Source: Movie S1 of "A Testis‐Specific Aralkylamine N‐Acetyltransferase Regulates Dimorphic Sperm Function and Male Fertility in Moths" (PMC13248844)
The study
Male moths make two kinds of sperm, eupyrene (with a nucleus, able to fertilise) and apyrene (without a nucleus, unable to fertilise). The authors use CRISPR/Cas9 to knock out LTNAT, which encodes an arylalkylamine N-acetyltransferase, in the fall armyworm Spodoptera frugiperda, and examine both sperm types in the male and in the mated female.

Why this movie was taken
It is the wild-type control for a companion movie of sperm from LTNAT-/- males. It shows apyrene sperm from the bursa copulatrix of a female mated to a wild-type male; the main text says the sperm were isolated from the spermatophore. Video microscopy, single greyscale panel; no fluorescent marker is mentioned for the movie, and sperm appear as thin dark lines on grey. The red clock at top left runs from 0 to 10.609 s over 50 frames (about 0.2 s apart if evenly spaced). No scale bar is visible in the frames seen, and the time after mating is not stated for this movie.

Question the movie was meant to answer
What movement, if any, do apyrene sperm from a wild-type male show after transfer to the female?

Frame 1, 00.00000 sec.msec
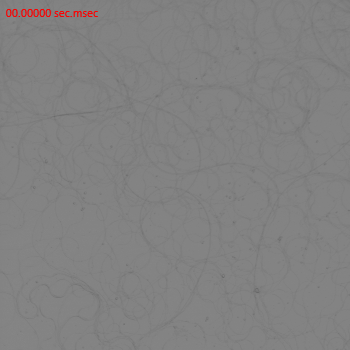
These are apyrene sperm, the anucleate sperm that moths make alongside the fertilising eupyrene kind. Each is essentially a long flagellum: in Lepidoptera generally, dynein motors slide the microtubules of a 9+9+2 axoneme to bend it, with mitochondrial derivatives running alongside. In other moths, apyrene sperm leave the male already separated from their bundles, and proteases in the male's secretions help trigger full motility around transfer to the spermatophore, the packet placed in the female's bursa. Their beating is thought to stir the contents, help separate eupyrene bundles and aid sperm movement toward the spermatheca, though these roles are still debated. LTNAT encodes an enzyme family that acetylates amines; its function in sperm is what the knockout tests. This wild-type sample sets the baseline for motility after transfer.

Here the sperm are mostly dispersed and densely overlapping, as very fine filaments thrown into wide loops, with a few tight, serpentine bends. Thicker strands probably mark several flagella running side by side, although eupyrene sperm cannot be excluded because no nuclear label is present. The smooth curves show flexible, apparently intact flagella, but a curved shape can be passive. One frame cannot tell whether they are beating; that requires bends to travel along the flagella in later frames.

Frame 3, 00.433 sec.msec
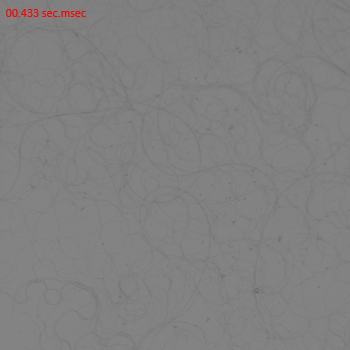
The apyrene sperm are motile: within 0.43 s many of the fine flagella have taken new shapes, while the thicker strands and most of the small particles beside them have barely moved. Bulk flow or drift would carry neighbours along together, so these flagella are most likely bending themselves, through the dynein-driven sliding described earlier. In the serpentine sperm, an open U-shaped bend narrows over two successive steps until it is almost a closed circle, and it and the neighbouring crest shift the same way along the flagellum. That fits a travelling bend, though sampling every 0.2 s may miss faster beats and cannot yet give a wave speed.

The sperm reshape largely in place, with no clear net progress so far. Crowding probably restrains them. The thicker strands keep their broad curves, perhaps because flagella lying together are stiffer or move along the same path, or because some strands are less motile eupyrene sperm; the movie cannot separate these.

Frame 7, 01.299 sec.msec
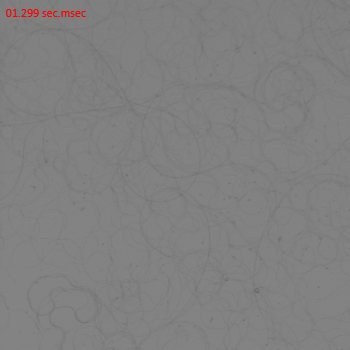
The apyrene sperm keep bending throughout this interval, so their motility is sustained and not a brief recoil after handling. In the serpentine line, the tight, nearly circular bend opens step by step into a wide lobe by about 1.08 s, which is larger still at 1.30 s. Below it, a second bend grows more slowly, its crest pushing outward a little in every frame. Such gradual change, the same way over several frames, suits active dynein-driven bending and makes a fast beat missed between frames an unlikely explanation here. By 1.30 s the line has split into two or three parallel lines in places, so it is probably a small group of sperm bending together and not one cell.

The thicker strands also look less like single stiff cells. The nearly straight one is most compact around 0.87 s, then loosens into separate lines, while another curved strand fades along part of its length. Flagella are probably joining, leaving or sliding along shared paths, though eupyrene sperm remain possible. Most particles stay nearly in place, arguing against bulk flow, and no clear net progress is visible.

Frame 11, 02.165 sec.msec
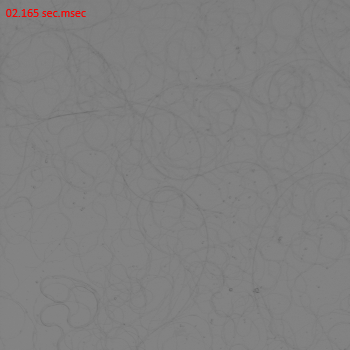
The apyrene sperm keep beating, and one small ring-shaped particle now gives a hint that they can move what lies around them. It shifts stepwise toward a similar ring close by, which stays put, as do most other particles. Contact with a beating flagellum, or the local flow it creates, probably pushes it; bulk flow would carry its neighbours too. This fits the proposed stirring role, but one particle is weak support.

In the serpentine group, the wide upper lobe narrows to a hairpin by 1.73 s and to a small hook by 1.95 s. By 2.17 s a new broad lobe lies there, probably because the next bend along the group has moved up into its place. The lower lobe meanwhile keeps growing, and its mouth slowly narrows. Dynein-driven bends thus seem to follow one another along the group, the upper ones changing faster than the lower.

The nearly straight strand, loosened at 1.30 s, becomes compact again. Its reversible tightening favours several flagella gathering and parting over a single stiff cell. Larger curved strands hold their paths, and net progress is still not evident.

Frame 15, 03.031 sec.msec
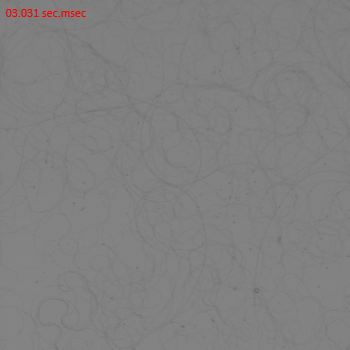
The apyrene sperm keep bending, and some now seem to slide lengthwise along curved paths, the first hint of progression. In the serpentine group, the upper lobe pulls back step by step until only a small, tight hook remains, while the lower lobe stays nearly in place and its mouth goes on narrowing. A flagellum feeding back along its own track could do this, although a bend tightening locally or a hidden, overlapping end would look similar.

The thicker strands also change as shared paths would. The nearly straight strand's compact stretch reappears farther along, toward the crossing, and one side of a large central arch strengthens by 2.60 s, then is largely gone by 3.03 s. Flagella probably pass through and leave, so the earlier view that large strands simply hold their paths needs qualifying. Their broad outlines persist, probably because crowded neighbours guide them.

The small ring-shaped particle keeps edging toward its stationary neighbour, consistent with local pushing by flagella. Net sperm speed cannot be read.

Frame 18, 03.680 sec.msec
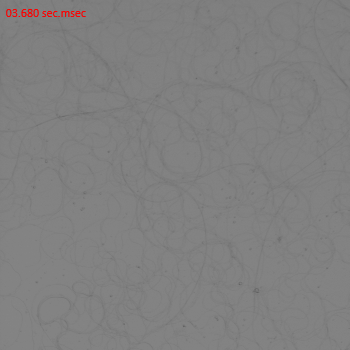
The apyrene sperm keep bending actively, and in the serpentine group the lower lobe completes a slow change under way since the start: its open C becomes an almost complete oval by 3.68 s, while the neighbouring cup-shaped bend flattens into a wide arc. One bend has therefore grown steadily for about 3.7 s. That fits sustained dynein-driven bending better than passive recoil, although a flagellum feeding into the loop could enlarge it too. The small hook above keeps withdrawing along the arch, which again suggests lengthwise sliding.

In the nearly straight strand, the compact stretch reappears farther from the crossing by 3.46 s, and the strand bows. This reverses the earlier shift, so it weakens the hint of steady progression along this strand: flagella may slide both ways, or different ones may come together in turn. The large lower arc keeps its path while fine flagella inside it rearrange, consistent with crowded neighbours guiding motion. The small ring-shaped particle moves closer to its stationary neighbour, again suggesting local pushing.

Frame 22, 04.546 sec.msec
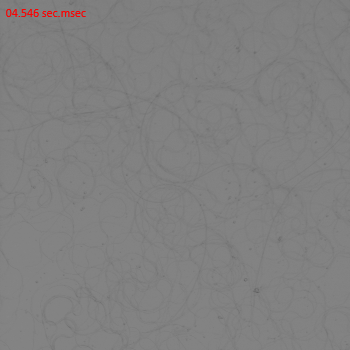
The apyrene sperm are still beating at 4.55 s, and flagella again gather and part on shared paths. The nearly straight strand stays compact until about 4.11 s, then separates into several roughly parallel lines by 4.55 s. This second loosening strengthens the case for several flagella over one stiff cell. Over the same interval, faint arcs around the large loop beside it resolve into a stronger outer curve, probably as flagella fall into line there. Contact with neighbours could produce this grouping without any active adhesion.

In the serpentine group, the oval keeps most of its outline, but from about 4.11 s a small curl grows inside its lower margin. Below it, the flagella leaving the oval bend into a new arch from about 3.90 s. A second bend is thus starting behind the first, as expected where dynein keeps generating bends along the flagella. The small ring-shaped particle keeps moving while its neighbour stays put, supporting local pushing. Net sperm progress remains unclear.

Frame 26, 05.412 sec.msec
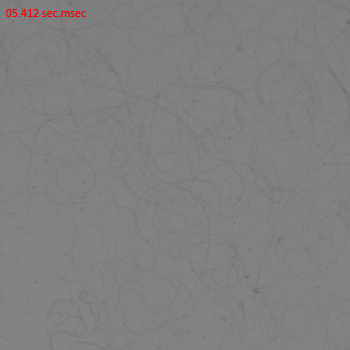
The apyrene sperm are still beating at 5.41 s, and the serpentine group near the lower left edge is coiling more tightly. Its oval lobe keeps its outline until about 4.98 s, while the small curl inside it grows into a complete little ring by 5.20 s. Deep bends form beside the ring by 5.41 s, and the new arch below it keeps rising. Dynein-driven bending probably produces this tighter curvature, though a second flagellum entering the coil could contribute. The hook above is now lost among other flagella.

The nearly straight strand becomes compact again by 4.98 s, then thins, while a curve branching from it strengthens, consistent with flagella gathering and taking different shared paths. Inside the large loop beside it, tangled flagella now form nested coils, perhaps guided by their neighbours. The small ring-shaped particle still moves but is no longer closing on its stationary neighbour, which fits local pushing better than attraction.

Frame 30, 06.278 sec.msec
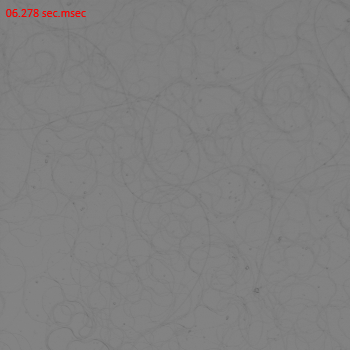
The apyrene sperm are still beating at 6.28 s, and at the left one fine flagellum now shows a bend travelling along it. Crossing an otherwise clear space, its trough moves toward the edge of the field in each frame from 5.63 s and deepens as it goes, while particles nearby stay put. This is the clearest sign so far of a travelling, dynein-driven wave.

Elsewhere, many flagella bend into small coils nested inside larger loops. Within the large arc below the centre, the rounded loops present since about 4.5 s tighten into a compact set of concentric curves by 6.28 s, while the arc itself hardly moves. In the coil near the lower left edge, the little ring and the deep bends beside it become two or three adjoining rounded loops. Confinement near the glass could also favour circling, but individual sperm cannot be followed around.

The nearly straight strand has thinned to a single line, about half as dense as at 4.98 s, so most of its flagella have probably left. The small ring-shaped particle jumps away from its stationary neighbour between 5.41 and 5.85 s, then nearly stops, and a second particle near the lower left coil shifts steadily sideways, as local pushing by flagella would produce.

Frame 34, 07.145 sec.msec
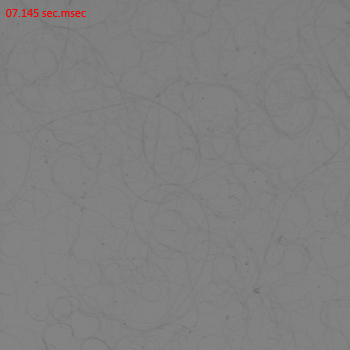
The apyrene sperm are still beating at 7.15 s, and the fine flagellum at left carries its bend onward. The trough deepens into a U by 6.50 to 6.71 s while still moving toward the edge of the field, then widens. A second, smaller bend follows it by 7.15 s, where overlap with a crossing strand makes it look like a deep hook. One bend travelling the same way for more than a second, with another behind it, is what wave propagation along an active axoneme predicts.

The compact coils described at 6.28 s are lost. Inside the large arc below the centre, the concentric curves have gone by 6.71 s, when a denser strand cuts across their place, and wider loops follow while the arc itself stays. The nested coils at upper right likewise give way to one broad oval with sinuous flagella inside. Settled circling would probably have kept those coils, so continual rearrangement seems likelier, though different flagella may have entered. In the lower left coil the smallest loop opens wider, so tight curvature is reversible there too.

The small ring-shaped particle moves slightly farther from its fixed neighbour, mostly before 6.71 s, then stalls: intermittent movement consistent with local pushing. Net sperm progress remains unresolved.

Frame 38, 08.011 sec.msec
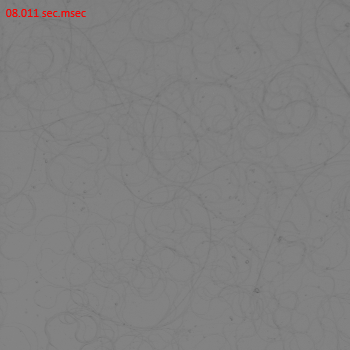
The apyrene sperm are still beating at 8.01 s, and the flagella in the broad oval at upper right now bend and gather together. A small loop forms inside the oval by 7.36 s, a strand then curves across it, and by 8.01 s a thick S-shaped band divides it while much of the rim remains. Several flagella have probably fallen into line along a shared path, with active dynein-driven bending shaping the curve, though one strongly bent flagellum overlying others could look similar.

In the lower left coil, the broad arch that has been rising from below since about 3.90 s takes over. It lifts gradually into the place of the small loops, the ring above it opens by 8.01 s, and the bend beside it narrows toward a U-shaped lobe. Bends therefore succeed one another there over a few seconds, as continued active bending would produce. The hook at left also opens, so it was transient or partly overlap.

The long strand at right keeps its path, so not every flagellum here is visibly reshaping. The small ring-shaped particle barely moves, so local pushing remains intermittent. Net sperm progress is still unclear.

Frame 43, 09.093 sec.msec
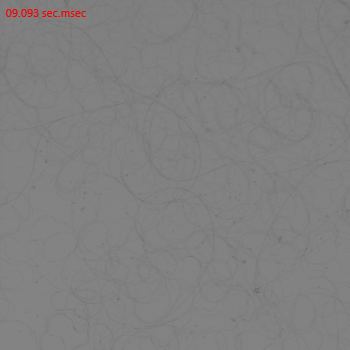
The apyrene sperm are still beating at 9.09 s, and the flagella grouped in the upper-right oval regroup within about a second. The thick S-shaped band loosens by 8.44 s, and a two-lobed outline with small coils at its waist replaces it by 8.66 to 8.88 s, then breaks into finer curves. Meanwhile, a long strand strengthens over the top of the oval and joins the strand to its left. Flagella have probably left the band and lined up along this longer path, though overlap hides which ones moved. Such quick turnover fits temporary alignment of actively bending neighbours better than a stable bundle.

In the lower left coil, the broad arch persists while the U-shaped lobe beside it narrows and shrinks, and the small curl inside the arch flattens away by 8.66 s. The sharper bends are thus the shorter-lived ones there. The long strand at right fades and bows near its lower end, as if flagella had left it. The small ring-shaped particle takes one short step by 8.44 s, then stalls, again consistent with intermittent pushing. Net sperm progress remains unresolved.

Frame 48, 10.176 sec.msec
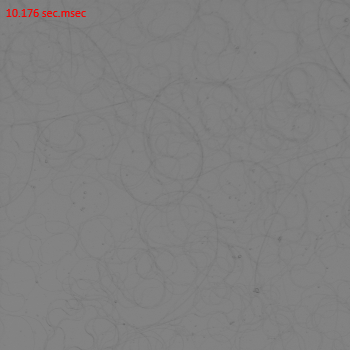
The apyrene sperm are still beating at 10.18 s, and below the nearly straight strand flagella bend into two adjoining rounded loops. The loops take shape between 9.31 and 9.53 s, and the sharp bend between them darkens and persists to 10.18 s. Several lines run side by side through it, so a group of flagella probably shares this curve, with dynein-driven bending creating it. The strand above straightens but stays a thin single line, with no return of the dense gathering seen before 5 s.

In the upper-right oval, a small loop forms by 9.53 s and remains, while the strand that had joined the rim to its left weakens. That alignment was therefore brief too. The right side of the central large loop strengthens as the top of the arc below it fades, perhaps because flagella shift between neighbouring paths.

The small ring-shaped particle resumes moving away from its fixed neighbour, with a clear step by 10.18 s, again fitting intermittent local pushing. Net sperm progress remains unresolved.

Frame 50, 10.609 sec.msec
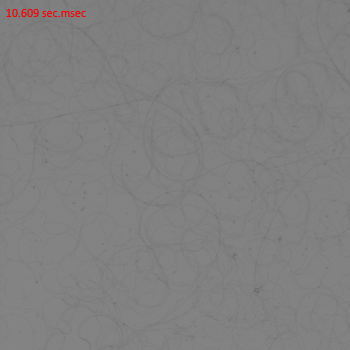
The apyrene sperm are still beating when the movie ends at 10.61 s. In the lower left coil, the flagella lose some tight bends while a broad loop widens beside a persisting hook. The small loop in the upper-right oval opens into a hooked curve. The two loops below the nearly straight strand grow fainter but keep their outlines and the sharp bend between them, so curvature lasts longer in some places than others, or is held there by neighbours. The small ring-shaped particle takes two more steps away from its fixed neighbour and now overlaps another particle, again probably pushed by flagella.

Overall, wild-type apyrene sperm show sustained, active flagellar bending after transfer, with no sign of slowing to rest over 10.6 s. One flagellum carried a bend steadily in one direction, and elsewhere bends grew and succeeded one another over seconds. Crowded flagella repeatedly gather and part, while some long curved lines hardly move from start to end. Local stirring is plausible, but beat rate and net swimming remain unresolved. This control alone says nothing about what LTNAT does; that needs the mutant comparison.

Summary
Apyrene sperm are essentially long flagella. In Lepidoptera generally, dynein slides the axoneme's microtubules to bend them, and motility is triggered around transfer to the female (PMC10926456). Here the wild-type sperm lay dispersed but crowded, and they were already reshaping by 0.43 s while most particles stayed put, so the flagella most likely bent themselves. A serpentine group of flagella near the lower left edge bent throughout: its upper bends closed and withdrew within about 2 to 4 s, its lower lobe grew steadily into an oval by 3.68 s and then coiled, and a new arch rose behind it from 3.90 to about 8 s. One fine flagellum at left carried a deepening bend in one direction from 5.63 to 7.15 s. The nearly straight strand was compact at 0.87 s, loose at 1.30 s, compact at 2.17 s, loose at 4.55 s and compact at 4.98 s, then thinned to about half its density by 6.28 s and stayed so. Some long curved lines hardly moved. One small particle moved intermittently, probably pushed by flagella. Bending continued to 10.61 s.

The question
Apyrene sperm from a wild-type male are motile after transfer: they show sustained flagellar bending, without visible arrest over 10.6 s. The movie answers this clearly for the presence of movement, but only partly for its kind. The best evidence is the reshaping from 0 to 0.43 s, the travelling bend at left, and the successive bends of the serpentine group. The companion movie of sperm from LTNAT-/- males gives a useful contrast: those flagella lie in curves too, but nearly keep their outlines. The pattern in one frame correlates with the next at about 0.61 in the wild type and 0.94 in the mutant, and after 1.7 s at 0.22 and 0.84. Curved shape alone is therefore no sign of beating; change of shape is. Density and contrast differ between the two fields, and one field of each cannot give a motile fraction or show how LTNAT acts. Sampling near 0.2 s and heavy overlap leave beat rate and net swimming unresolved. Sperm identity rests on the authors' description.

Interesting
The small ring-shaped particle follows a curved course, about three-quarters of a loop, across the frames at 0, 2.17, 5.41, 8.01 and 10.61 s. Flagella on a circular path, or the local swirl they create, may carry it. The path is clear, the cause a guess. Tracer beads, with immobilised sperm as control, would test stirring.

The large central loops outlast the fine flagella inside them. They could be shared tracks that different sperm use in turn, slower or immotile sperm, or eupyrene sperm. I am confident of the persistence, less of any explanation. Sparse labelling, a nuclear stain and dilution would separate these.

The bends that can be followed are slow: in the serpentine group one grew for nearly 4 s before the next rose behind it. Their smooth change over many frames argues against fast beating sampled too coarsely, at least there. Crowding, a thick medium, several flagella bending together, or low activation could each slow them. I am moderately confident of the pace, not of the cause. High-speed imaging of diluted sperm, with and without a dynein inhibitor, would tell.

